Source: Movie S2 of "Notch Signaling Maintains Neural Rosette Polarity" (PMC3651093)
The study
The authors examine how Notch signalling relates to apical/basal polarity and neuronal differentiation, in mouse embryos and in mouse embryonic stem (ES) cells differentiated as monolayers in N2B27 medium. These cultures form neural rosettes: colonies of neural progenitors arranged around a central lumen, used as an in vitro counterpart of the neural tube.

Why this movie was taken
It is the untreated control for a companion movie of cultures given DAPT, a γ-secretase inhibitor that blocks Notch receptor cleavage. The cells are probably CSL+/- ES cells (the control genotype), as in the companion movie; this caption does not say. The day is unclear: the text says treatment began on day 7 of differentiation, the companion caption day 6. Single greyscale transmitted-light view, no fluorescent marker or labels. Imaged overnight at 37°C, 10× objective, one image every 20 min; 60 frames. No clock or scale bar.

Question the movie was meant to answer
How do the shape and cell arrangement of existing rosettes behave overnight without inhibitor?

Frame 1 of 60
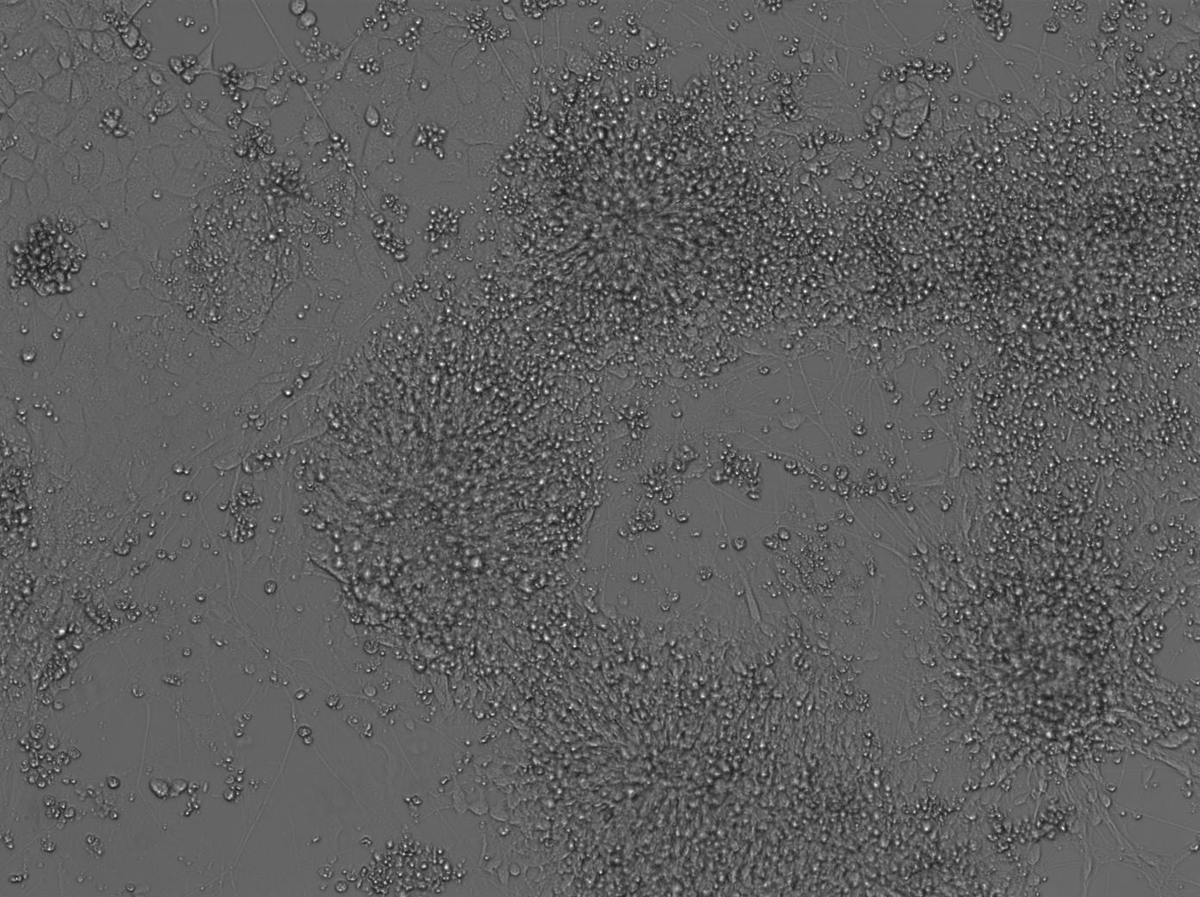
These neural progenitors have already organised into rosettes, an in vitro counterpart of the neural tube wall. In the two colonies of the close-up, elongated cells line up like spokes, most clearly in the upper one, where they converge on a common centre. From other work, each spoke is a polarised neuroepithelial cell, its apical end held to its neighbours by N-cadherin junctions around a small lumen and its basal end facing outward. Progenitors normally divide at the apical surface, while newborn neurons detach and move basally. Those neurons present Delta to their neighbours; γ-secretase then cuts the activated Notch receptor, and its freed intracellular domain works with CSL to switch on Hes genes, which hold the neighbours as progenitors.

With no inhibitor here, that cleavage should continue, so the movie tests whether existing rosettes keep their radial order overnight. Transmitted light shows cell shape and packing, but not polarity proteins, Notch activity or, at this focus, a clear lumen.

At the start, several rosettes are joined by dense cell bridges around a sparse clearing. Thin processes, probably neurites, cross the open ground, flat cells spread beside the colonies, and clumps of small round bodies are probably dying or loosely attached cells.

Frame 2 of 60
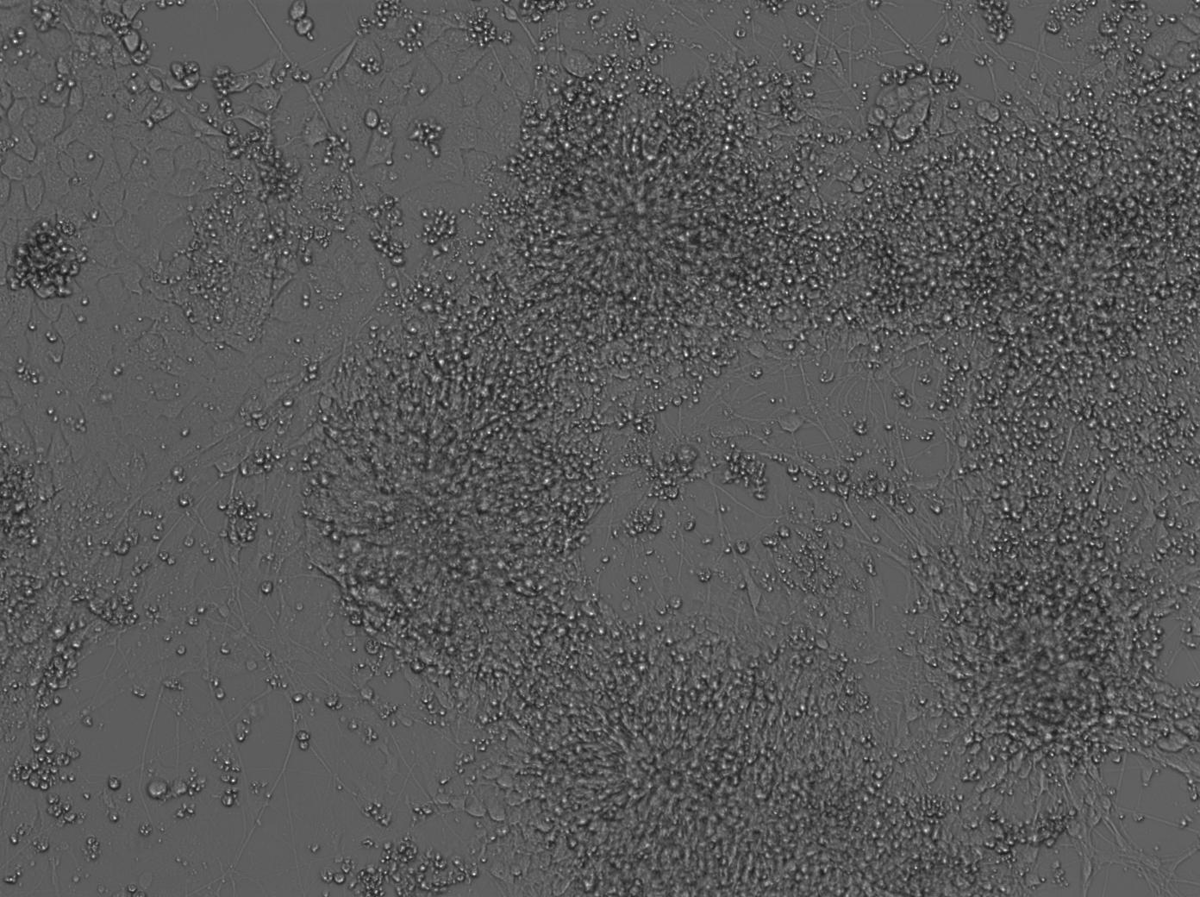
The rosettes hold their architecture over these 20 minutes: each colony keeps its position and outline, the dense bridges between them persist, and progenitors in the upper colony still converge on one centre. That centre looks slightly more compact, but contrast shifts across the whole field, so a small focus change is a likelier explanation than apical constriction.

Stable order need not mean still cells. The fine pattern of cell bodies within the colonies differs between frames, although single cells cannot be followed at this spacing. In other neuroepithelia, nuclei travel between the basal and apical sides during the cell cycle while apical junctions hold the ring together; similar movement is probably occurring here but is not resolved. Outside the rosettes, some flat cells on the open ground change outline, as expected of loosely connected, motile cells, while most of the round-body clumps shift only slightly.

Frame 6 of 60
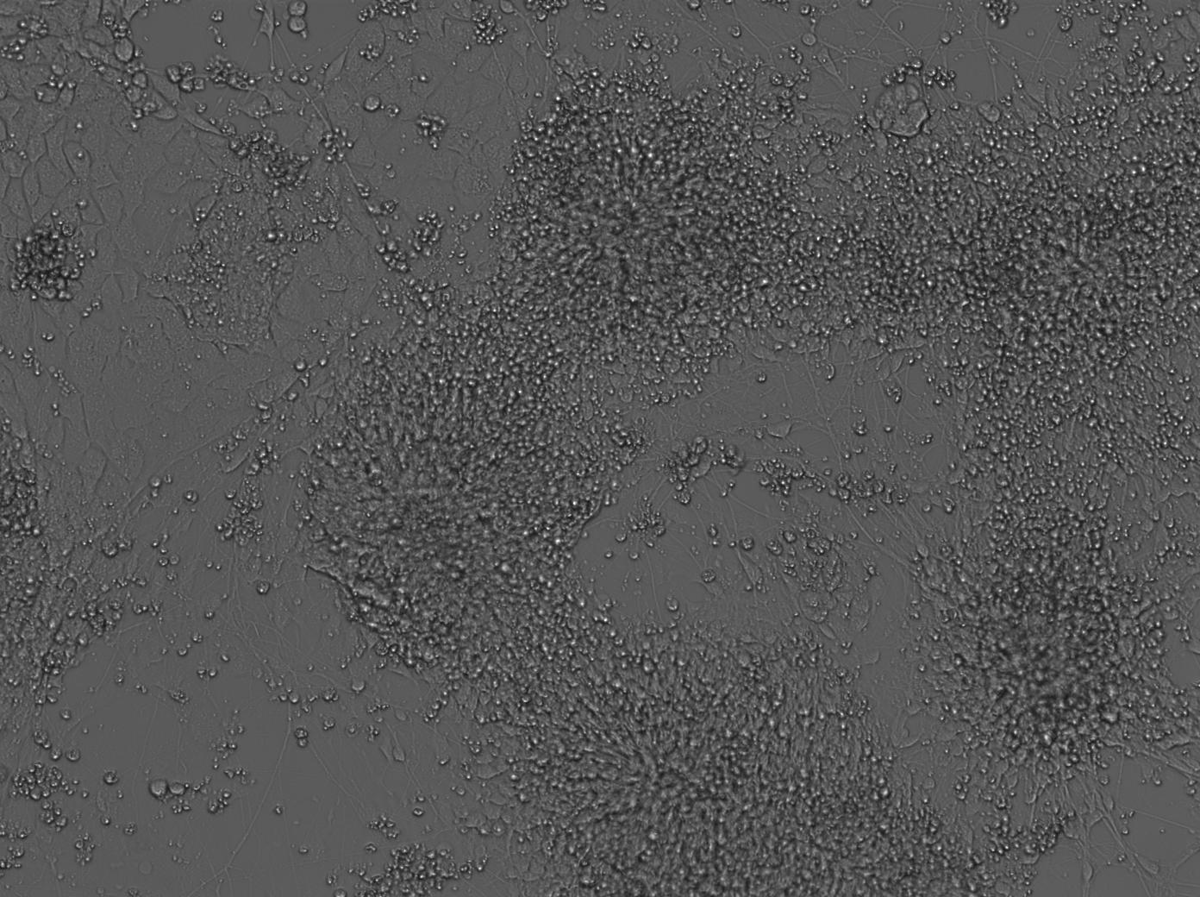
The rosettes keep their radial order for another 80 minutes while the cells inside keep rearranging. In the upper colony, progenitors still point toward one centre, although the pattern of bright cell bodies around it differs at every time point. The simplest reading is that apical attachment holds the ring while cell bodies shift along their spokes, but no single nucleus or division can be followed. The left colony's spokes remain traceable, with no steady gain over the start, so I would not call this new polarisation.

The looser surroundings change more. Round-body clumps in the central clearing shift and regroup, probably carried by the cells or processes beneath them, and some come to lie against the left colony's inner flank, where the loose fringe extends a few cell widths into the clearing. Near the upper colony, a patch of large, clear cells draws into a more compact cluster, suggesting that their mutual adhesion and contractility outweigh their hold on the dish. The rosettes' dense cores show no comparable contraction or spreading, and the bridges between them persist.

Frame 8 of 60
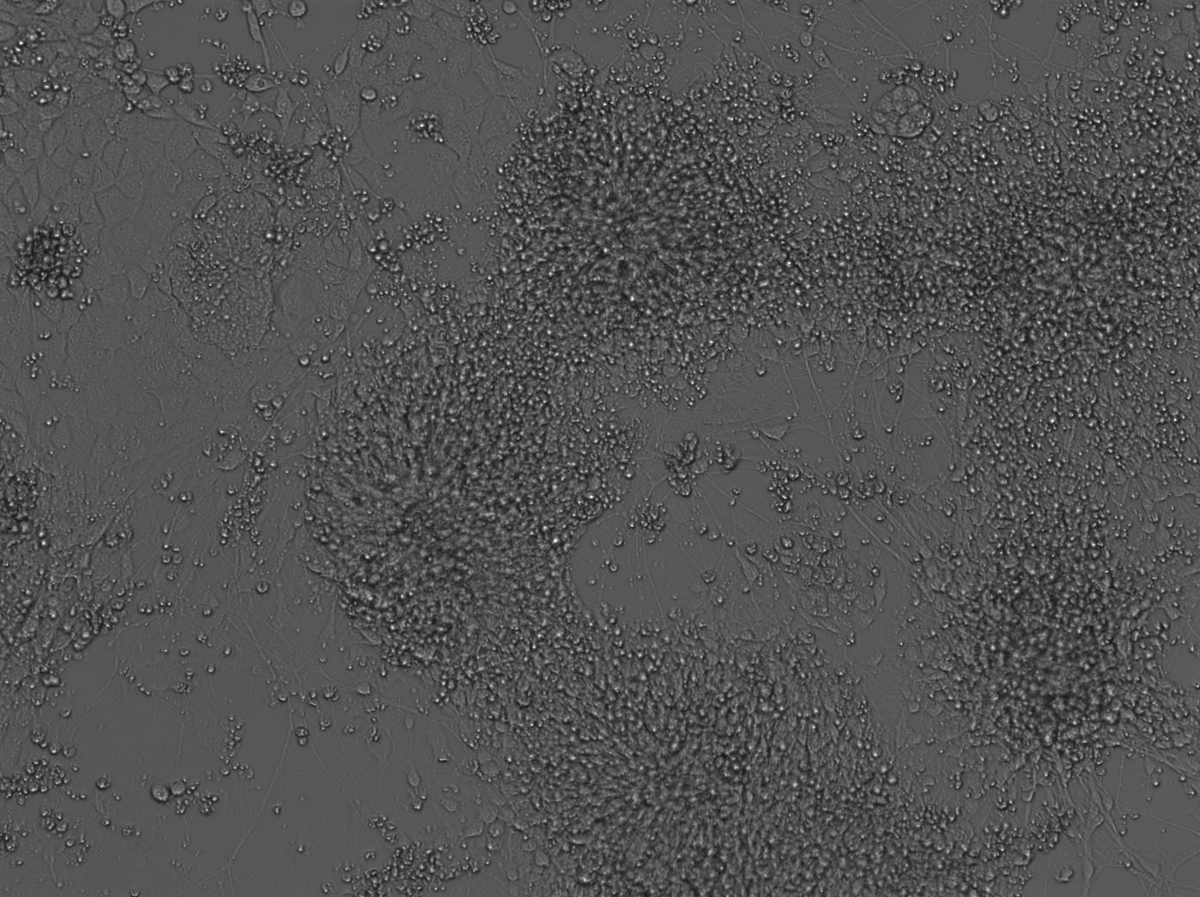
The rosettes keep their radial order, and in the left colony it now reads more securely: the elongated progenitors point to the same small region at successive time points, even as focus varies and the bright cell bodies around them change pattern. A stable centre with a changing periphery fits cells tethered at their apical ends while their bodies shift, though the junctions and individual nuclei remain unresolved.

The margins flicker rather than move. Beside the left colony's outer flank, border cells keep a thin projecting edge attached to the dish: its outline softens with focus, but its tip stays in place, so I see no retraction. The upper colony's border facing the neighbouring mass looks somewhat rounder, but I would wait before calling that compaction. In the clearing, clumps of round bodies regroup again, while the cluster of large, clear cells stays compact, so its earlier gathering was not a momentary fluctuation. I see no rosette breaking up or fusing with another.

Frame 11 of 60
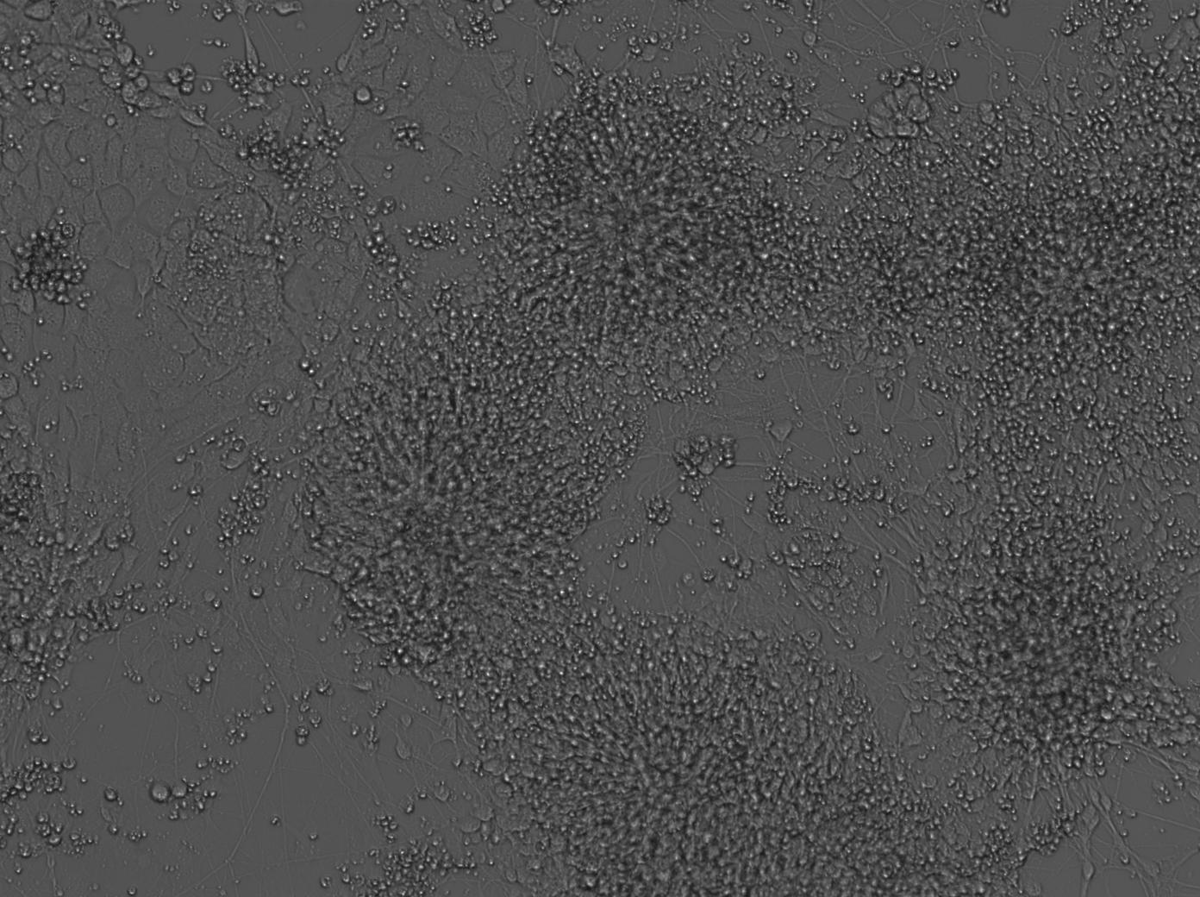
The rosettes keep their apical organisation for another hour. In both the upper and left colonies the elongated progenitors still converge on the same centres, and the upper colony's spokes can now be traced further out. Since their sharpness rises and falls between time points, this is better read as focus and shifting cell bodies than as new polarisation. The rounder upper border noted earlier has not become progressive compaction.

The clearer event is in the central clearing, where two neighbouring clumps of round bodies draw together into one. Thin, straight processes run to this clump from several sides, so tension in these probable neurites, together with cell adhesion, may be pulling the clumps together; crawling cells beneath them could do the same. The left colony's inner flank holds its position against the clearing. The cluster of large, clear cells stays together but becomes less evenly rounded, suggesting its cells still rearrange within their shared contacts.

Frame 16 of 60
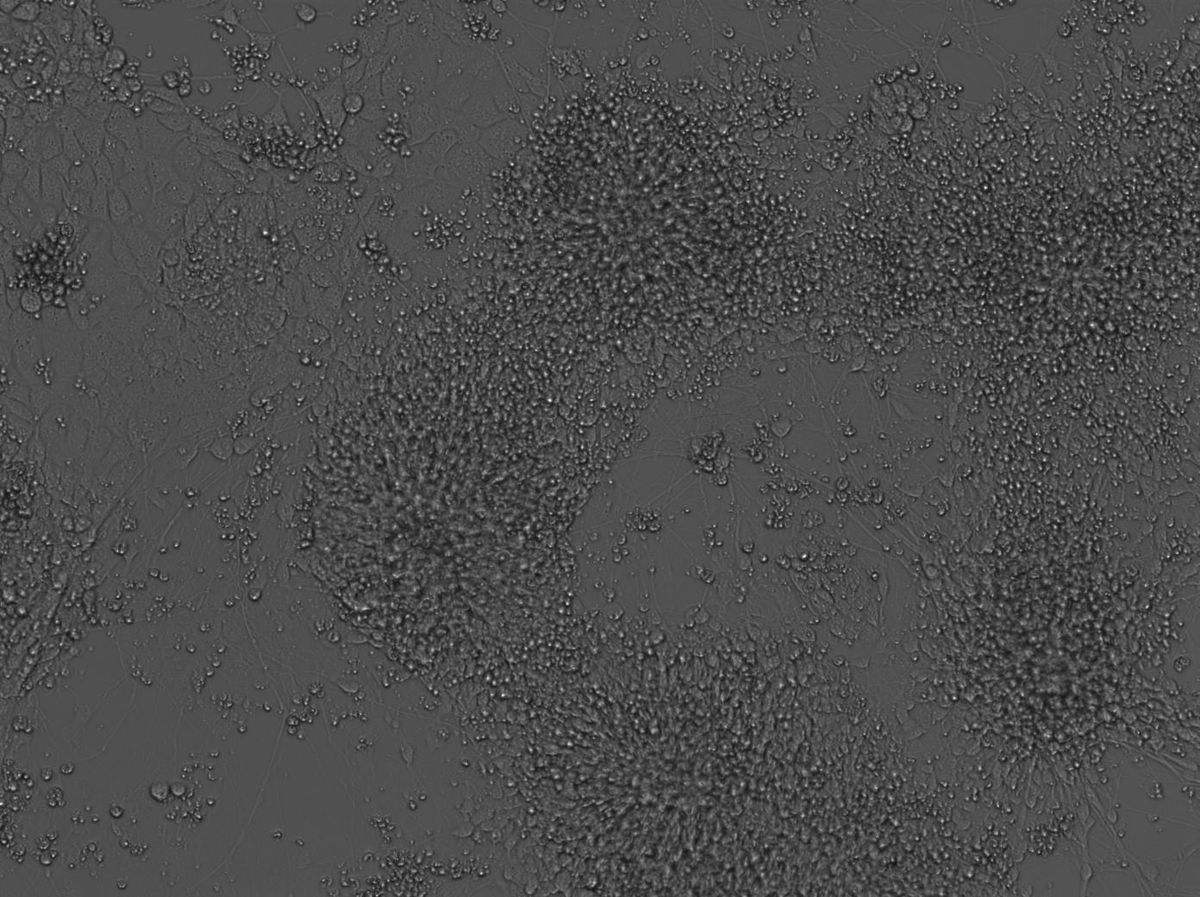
The rosettes keep their radial architecture for another 100 minutes, while their margins tighten slightly. In the left colony, the loose inner fringe draws back from the clearing by about one cell width, reversing a little of its earlier advance, and the outline becomes smoother. The lower colony's edge facing the clearing also pulls in a little, while its progenitors converge on one region as clearly as at any time so far. Adhesion and cortical tension among progenitors could round up a colony this way, with apical contraction perhaps contributing; loose border cells moving away would look similar. The change is small and does not advance evenly, so I would call it modest compaction at most.

The clump merger in the clearing did not last: a smaller group of round bodies separates from the main clump, which stays anchored among thin processes. Its contacts are evidently weak, and pulling by neurites or underlying cells probably divides clumps as readily as it joins them. Outside the upper colony, a row of round bodies gathers into a rounder group. These loose bodies rearrange while the rosettes stay coherent, consistent with stronger junctional adhesion among the progenitors.

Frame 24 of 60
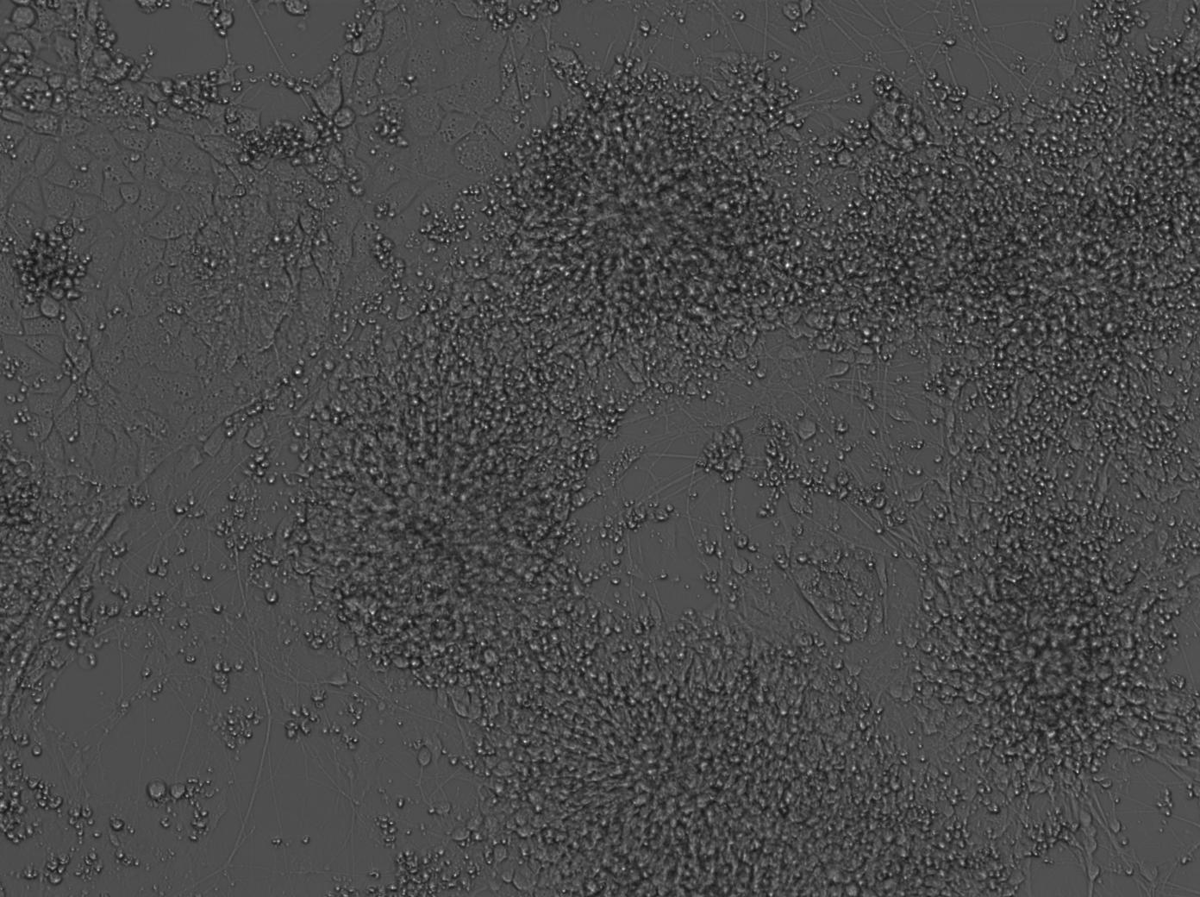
The upper and left rosettes keep separate apical centres while the tissue joining them loosens. The dense bridge between them looks sparser and flatter, with individual cells showing along its edge with the clearing, and the upper colony stands out as a more distinct, rounded mass. Its progenitors still converge on one centre, which varies in sharpness with focus. Cohesion within each rosette probably draws cells in from the bridge, though bridge cells spreading or crawling away would look similar. The left colony's fringe along the clearing draws in a little further, but its outer flank stays ragged, so any tightening is local.

Outside the rosettes, the sheet of flat cells beside the left colony acquires a long, smooth free border, with speckled flat cells on one side and nearly bare ground crossed by thin processes on the other. Round bodies and single cells collect along it. Tension along the sheet's edge probably smooths it, and cells or neurites may use it as a track. In the clearing, thin processes become easier to see, and the group that left the main clump does not return: it stays apart and joins a neighbouring row of round bodies, again showing how easily those contacts are exchanged.

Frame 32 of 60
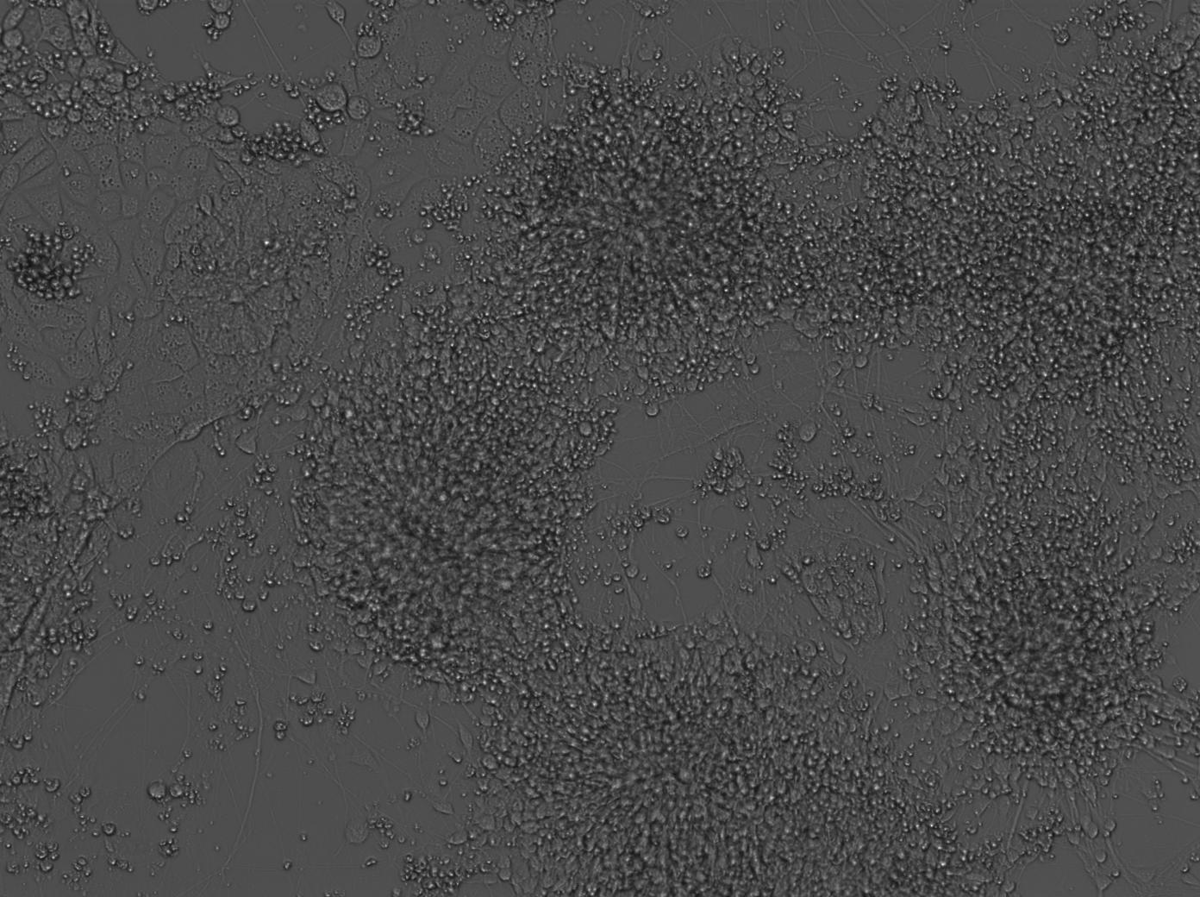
The rosettes keep their separate centres, but only parts of their margins tighten. The lower-right colony becomes more compact as its ragged cells on the side away from the clearing pull in by roughly a tenth of its radius. The upper colony's border along the clearing looks cleaner and denser without moving much, and its progenitors on that side line up as spokes toward the same centre. Cohesion and cortical tension probably drive this, though loss of loose border cells would look similar. The left colony does not visibly shrink, while its spokes become fainter than in the first hours; the lower colony's stay clear, so a field-wide loss of focus is not the obvious cause.

The bridge between the upper and left colonies stays loose without parting, and each keeps its own centre, so its thinning has not led to separation or fusion.

Along the free border of the flat sheet, a spindle-shaped cell becomes distinct, with a thin process at each end following the border. It is probably a migrating cell or young neuron using the edge as a track, though nothing identifies it. The border itself remains. Clumps in the clearing change shape but remain near their earlier sites, presumably held by the surrounding processes.

